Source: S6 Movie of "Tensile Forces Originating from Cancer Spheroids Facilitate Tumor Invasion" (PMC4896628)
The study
The authors embed multicellular spheroids of CT26 mouse colon carcinoma cells (stably expressing cytoplasmic GFP) in collagen I gels, as a model of a tumour in its extracellular matrix, and study the mechanical interaction between spheroid and matrix and its relation to cell invasion.

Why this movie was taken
It belongs to the laser microsurgery experiments. A spheroid was left in unlabelled collagen for 48 h; then a small square of the gel (stated as 10–20 µm) next to the spheroid was ablated with a pulsed 800 nm two-photon laser. Single panel: red is light reflected by collagen fibres (488 nm reflection mode), not fluorescence; the GFP channel is not shown. Images were taken before and after ablation, every 10 s; printed clock 0 to 90 sec, 10 frames. Each frame is a z projection (3 µm stack per the caption; Methods say 10 µm). The white scale bar has no printed length. The spheroid's position is not labelled in the frames.

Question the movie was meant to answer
How does the collagen network around the site respond to a local laser cut, if at all, and how does any response develop over time?

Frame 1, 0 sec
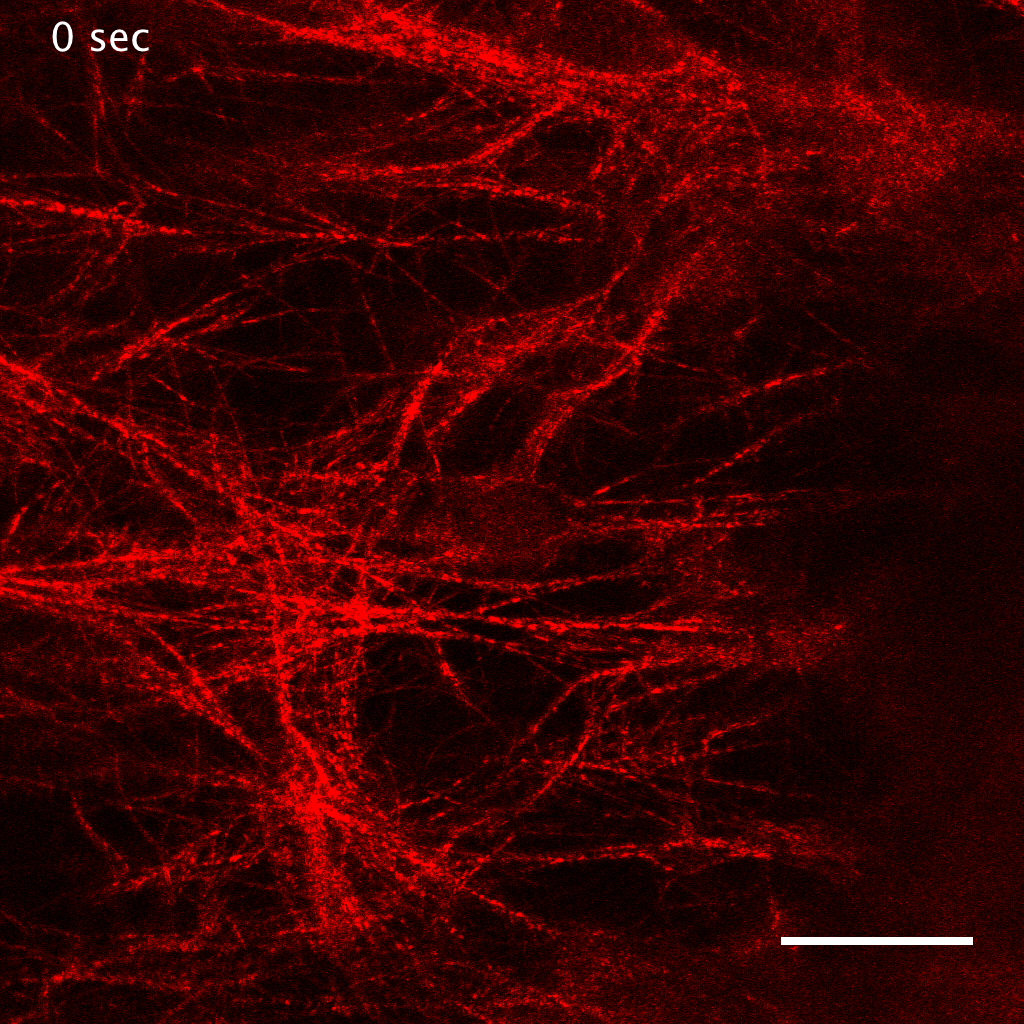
The collagen I gel is a network of crosslinked fibrils that carries force well in tension but buckles easily when compressed. CT26 cells attach to it, typically through integrins, and actomyosin contraction can pull fibrils together into aligned bundles; the cells can also push on the gel as they grow, or cut and remodel it with proteases. After 48 h next to a spheroid, the matrix here is far from uniform: thick bundles converge on dense nodes, with thin fibrils and fibre-poor pores between them. Many bundles run roughly parallel and end at a dim, fibre-poor zone on one side, which is probably the spheroid, so these would be radial fibres reaching its edge. A hazy oval body lying among the bundles may be a cell that has moved into the gel, but without the GFP channel I can't confirm it.

Straight, aligned bundles suggest tension, yet alignment could also be left over from earlier pulling and since fixed by crosslinking or plastic rearrangement. The cut tests this: stored tension should make the severed fibres recoil, quickly if elastic and more slowly if viscous drag or fibre rearrangement limits them, whereas a relaxed network should barely move. No clear cut is visible yet, so I take this as the uncut reference state.

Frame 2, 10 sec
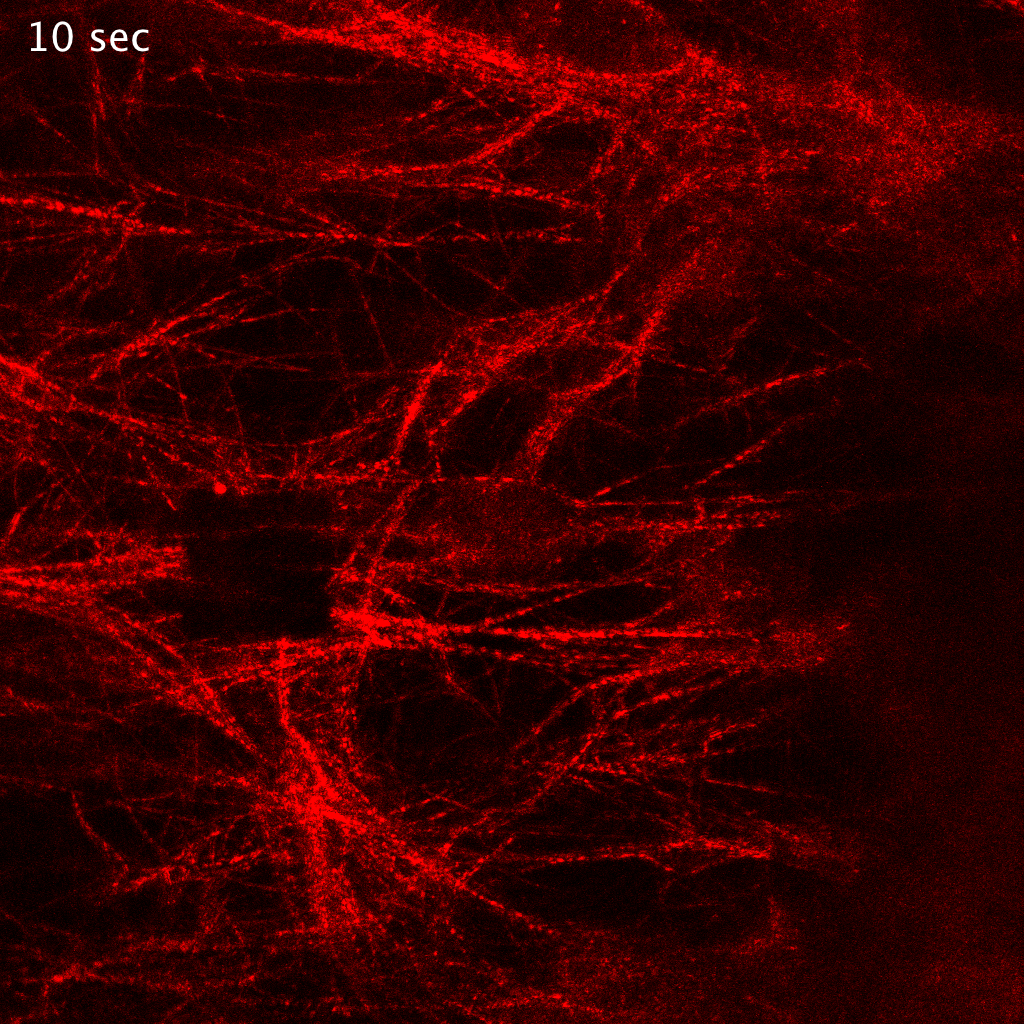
The collagen network recoils as the laser opens it, so the fibres here were holding tension. The dense crossing of bundles beside the main node is gone, leaving a nearly square gap whose straight edges mark where collagen was removed. The evidence for recoil is the movement of the fibres that survive. On the presumed spheroid side, the node and its long bundle have moved by roughly a tenth of the gap's width, partly away from the cut and partly sideways.

The bundle stays straight. Its sideways shift fades to nothing at the presumed spheroid edge, while its lengthwise shift of 3–4% of the gap's width is similar all along it. The bundle has thus swung about its spheroid-side end and slid toward the spheroid as one piece, as if the lost fibres had been holding it out against a pull from that side. Opposite, the severed stump has drawn back by 2–3%, and a slanting bundle beside it has swung outward by up to 5%.

The lower node and the intact bundle below the gap shift only about 1%, and distant fibres hold still. The recoil is therefore local, and the uncut fibres probably limit it.

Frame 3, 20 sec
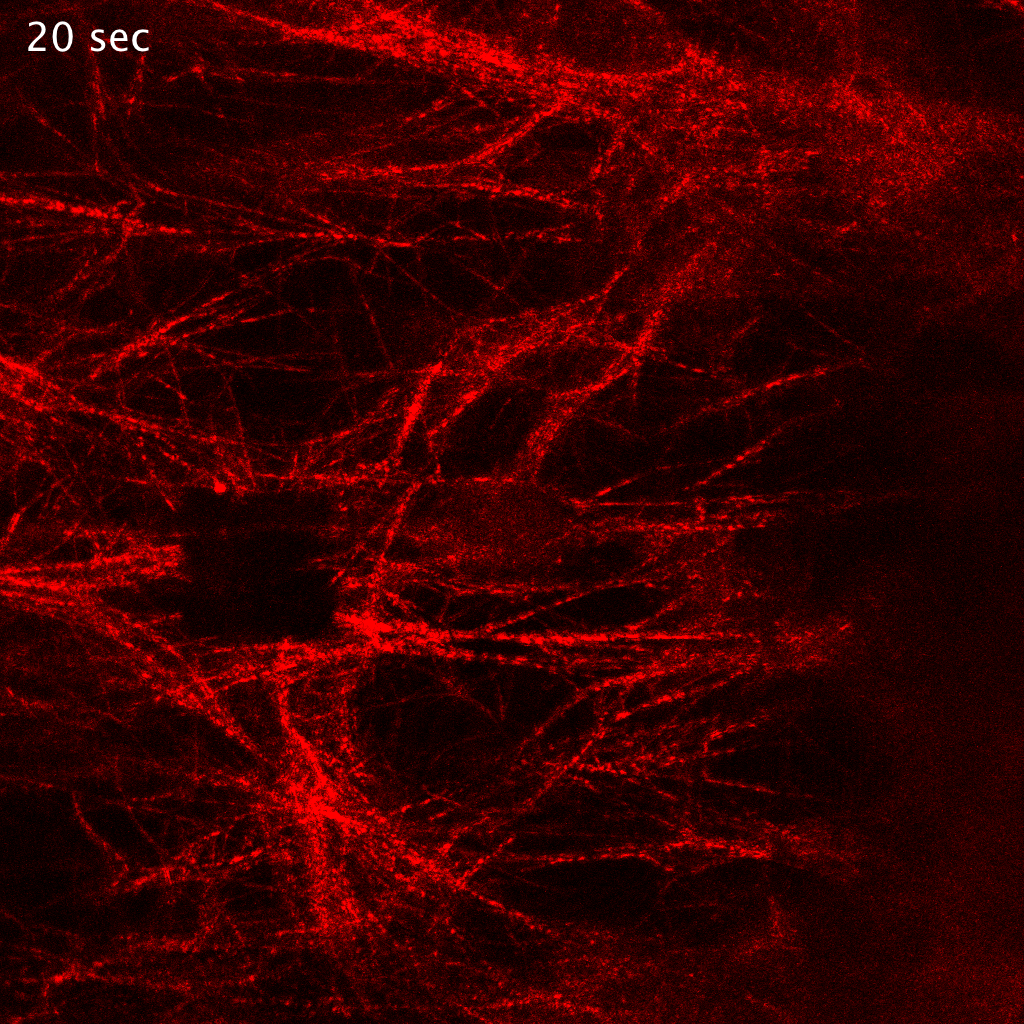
The collagen network is still recoiling, so the opening is not purely instantaneous: fluid drag or slipping contacts between fibres are slowing it. On the presumed spheroid side, the node and long bundle move on by another 4% of the gap's width in the same direction as before, about two-fifths of their earlier shift. The opposite stump draws back by about 1% more, and the dark gap grows measurably while distant fibres stay put. Further movement in the same directions on both sides of the cut is what delayed release of tension should look like.

The thin fibrils follow. Those in the pore beside the long bundle shift with it, so the strain spreads into finer mesh. Above the node the branches regroup, with a few loose fibrils now pointing into the space. Their lost anchorage probably lets them pivot, though shifts in depth could look similar in a projection. The bundle toward the spheroid remains straight, and the lower node and the intact bundle below the gap hold nearly still, probably bearing load that the cut fibres have shed.

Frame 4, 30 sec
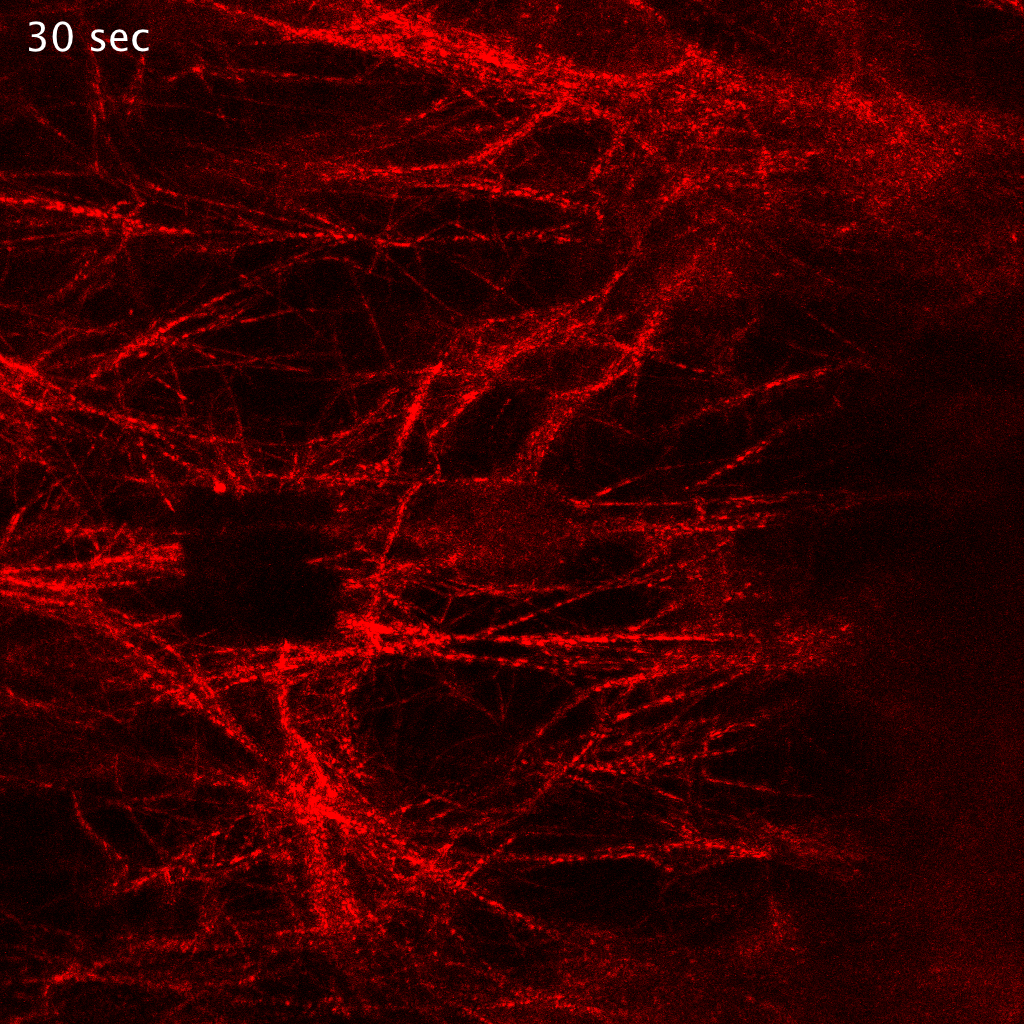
The collagen network's recoil is slowing. The node and long bundle on the presumed spheroid side move on by about 1.5% of the gap's width, less than half of the previous step, and the opposite stump by under 0.5%. With each step a little under half the one before, the network is approaching a new balance with a relaxation time of about 10 s. In other work, small shear strains in collagen gels relaxed with a viscoelastic time of about 30 s [PMC5635002], so a fast viscous phase is plausible here, though a small local cut need not match a bulk gel.

The thin fibrils beside the cut rearrange more visibly. Above the node, the slanting branch that lay next to the main strand is no longer distinct, leaving one cleaner strand, and a loose fibril points clearly into the gap. The branch may have swung against its neighbour or drifted out of the projected depth.

The bundle toward the spheroid stays straight without visible buckling, as expected if it was tensed and is shortening its reach by sliding rather than being pushed. The lower node holds still.

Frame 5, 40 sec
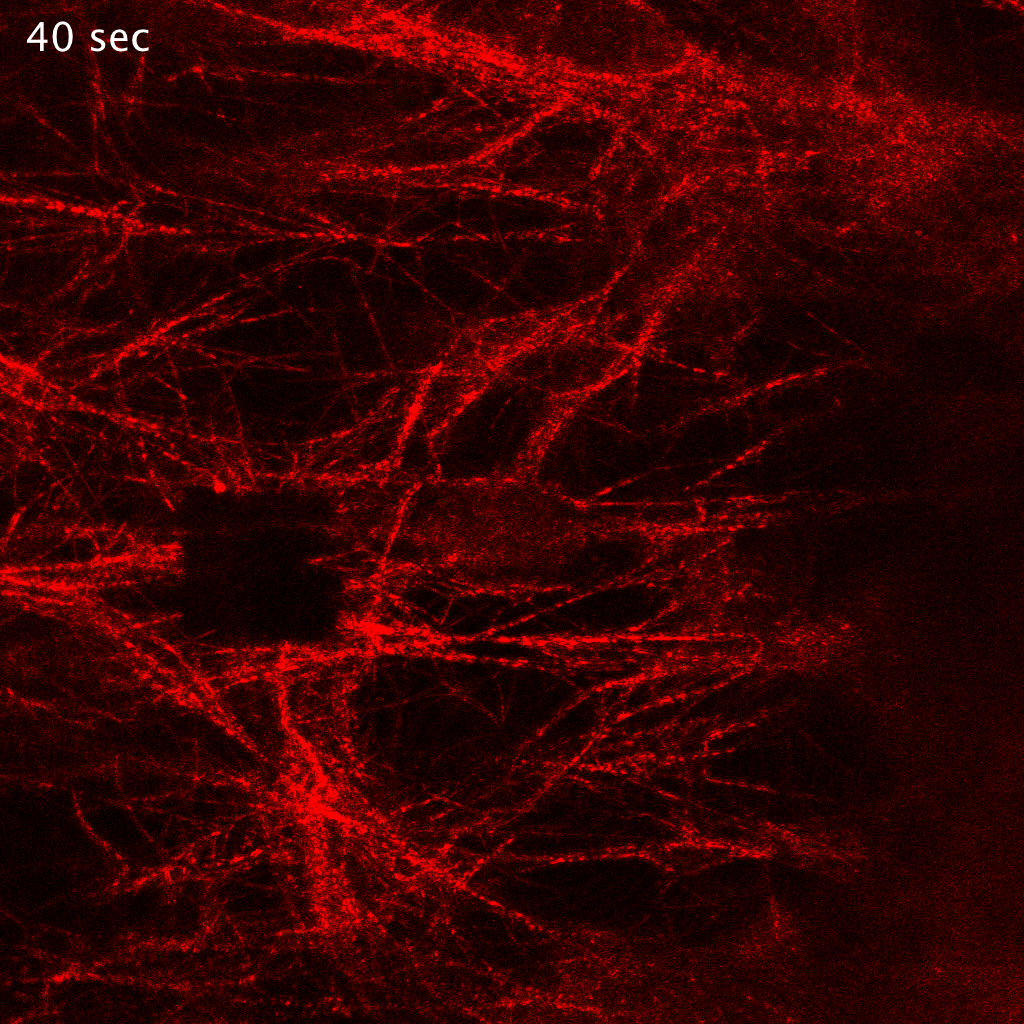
The collagen network has nearly reached its new shape. The node and long bundle on the presumed spheroid side still creep in the recoil direction, but by only about 0.5% of the gap's width, and the opposite stump has stopped measurably. The strand above the node keeps turning slightly and the loose fibril keeps pointing into the space. The fast release is therefore largely over, with a small slow remainder on the side that moved most, perhaps from weak contacts slipping.

The gap has opened a little since the first post-cut frame and not closed. If the spheroid were mainly squeezing this region outward, removing collagen should have let the edges move inward, so tension rather than compression was released. The intact fibres below probably keep it from opening further.

Near the presumed spheroid edge, a thin curved strand that was faint before now stands out at the end of the long bundle. Because that bundle has slid toward this edge along its whole length, the strand could be a fibril bent by the shift, as well as one bending around a cell or moving into the projected depth.

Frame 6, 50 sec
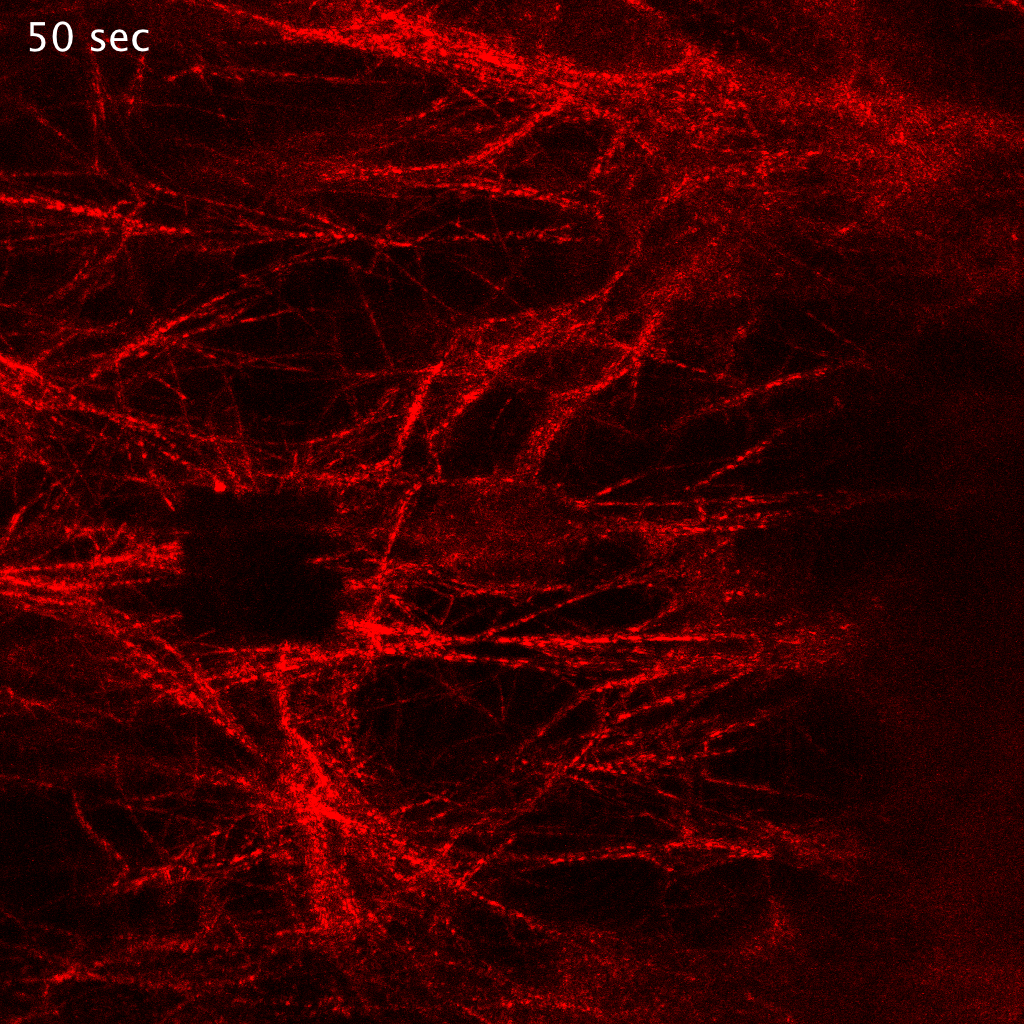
The collagen network does not visibly change over this interval, but careful tracking shows the long bundle and its node still creeping the same way, by about 0.3% of the gap's width. Most of the fibres on the presumed spheroid side share this direction, while distant fibres show no such shared drift. The stump stays put. A fast recoil followed by slow creep fits a gel that first rebalances against fluid drag and then yields slightly at weak contacts, with the intact bundle below the gap still bracing the edges.

The curved strand near the presumed spheroid edge, which I noted at 40 sec, is still there with the same bend. That makes momentary reflection flicker less likely and leaves a bent fibril, perhaps one deformed by the sliding bundle. The hazy oval body keeps its place and outline among the bundles. If it is a cell, it has not visibly contracted or let go of the surrounding fibres after the nearby cut.

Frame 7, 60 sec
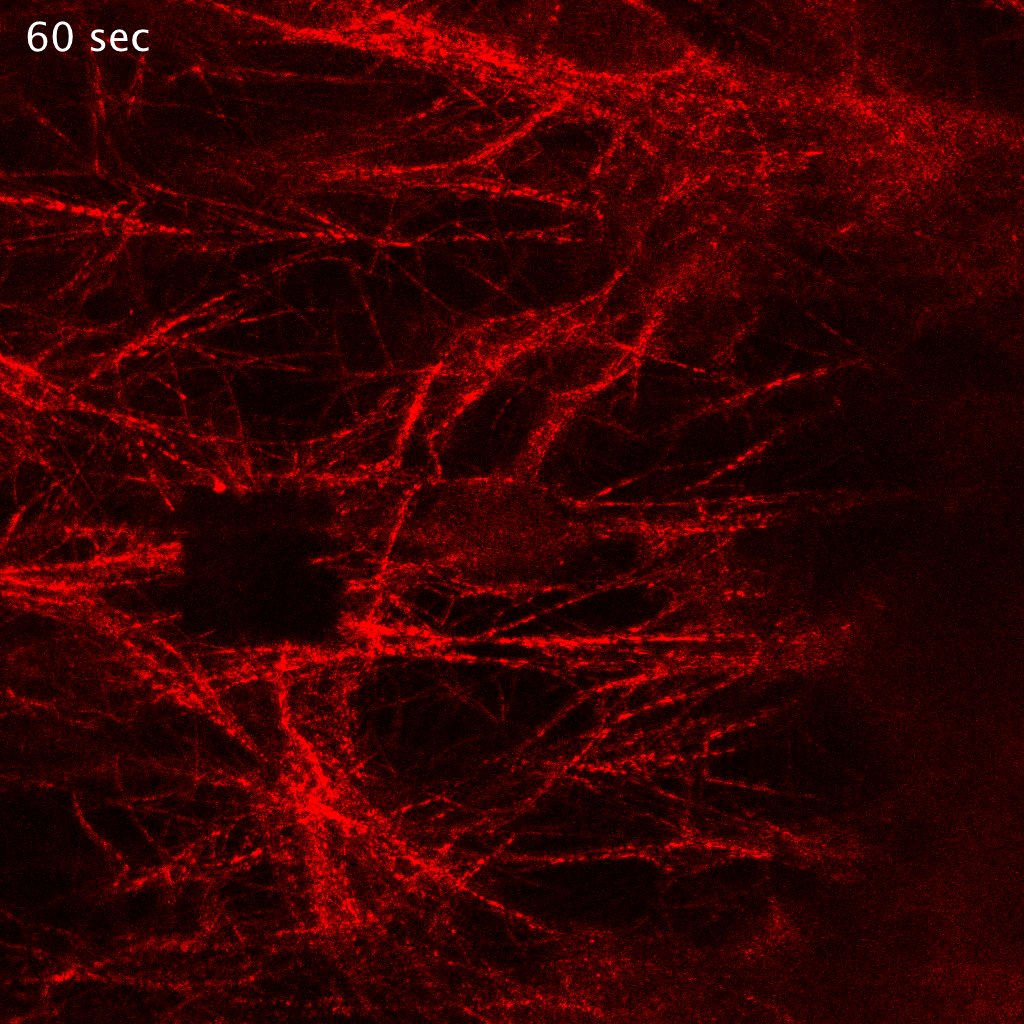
The collagen network again does not visibly change, although tracking still finds the node and long bundle creeping toward the presumed spheroid and away from the gap by roughly 0.4% of the gap's width. The stump keeps its position. The bundle is still straight and the loose fibril still points into the space, moving only with its base.

The thin fibrils in the pore just below that bundle are a useful comparison. They followed the bundle during the early recoil, but over this interval their crossings and the V-shaped junction among them stay put within measurement error. They bend far more easily than thick bundles, so the remaining creep is probably too small to carry into them over 10 s, or is taken up between them and the bundle.

The hazy oval body also keeps its outline. Cells usually need minutes to adjust their traction or remodel matrix, so this slow tail is best read as the gel's passive mechanics and says little about any slower cellular response.

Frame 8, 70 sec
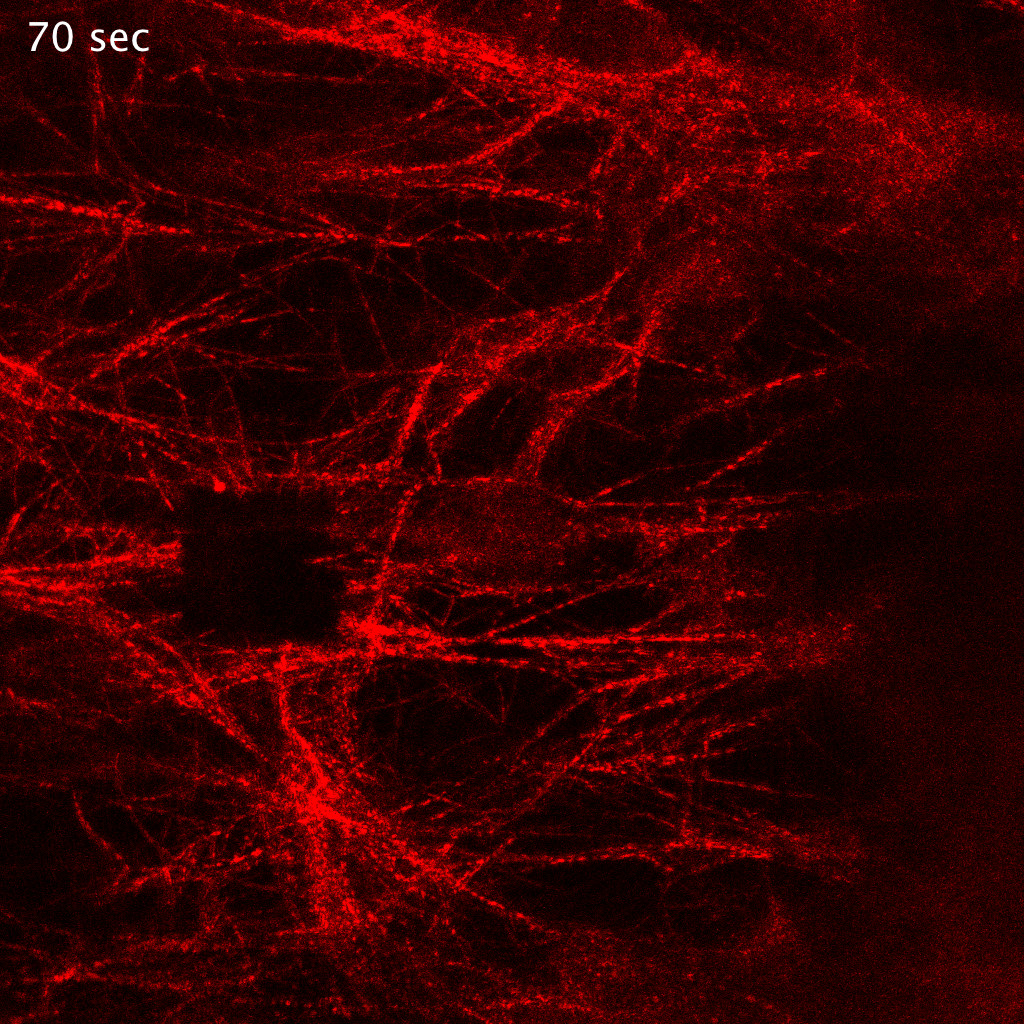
The collagen network looks still, about 60 s after the first post-cut frame, and its creep has become very slow: the node and long bundle move by only about 0.2–0.3% of the gap's width, in the same direction as before. The stump and the loose fibril keep their positions, and the thin fibrils in the pore below the long bundle still meet at the same V-shaped junction. In other work, strained collagen gels show a fast viscoelastic relaxation followed by a plastic one about ten times slower, as fibres slide and merge [PMC5635002]. The drift seen here after 30 sec could be the start of such a slow phase, but it is too small to say so with confidence.

The word "cut" needs tempering for the long bundle. Its node at the gap's corner still joins the intact bundle along the lower edge, so it may be only partly severed, and it could move only as far as that bridge allowed. The stump across the gap has a clearly free end, yet it retracted less, so crosslinks along its length or to uncut gel above and below probably hold it.

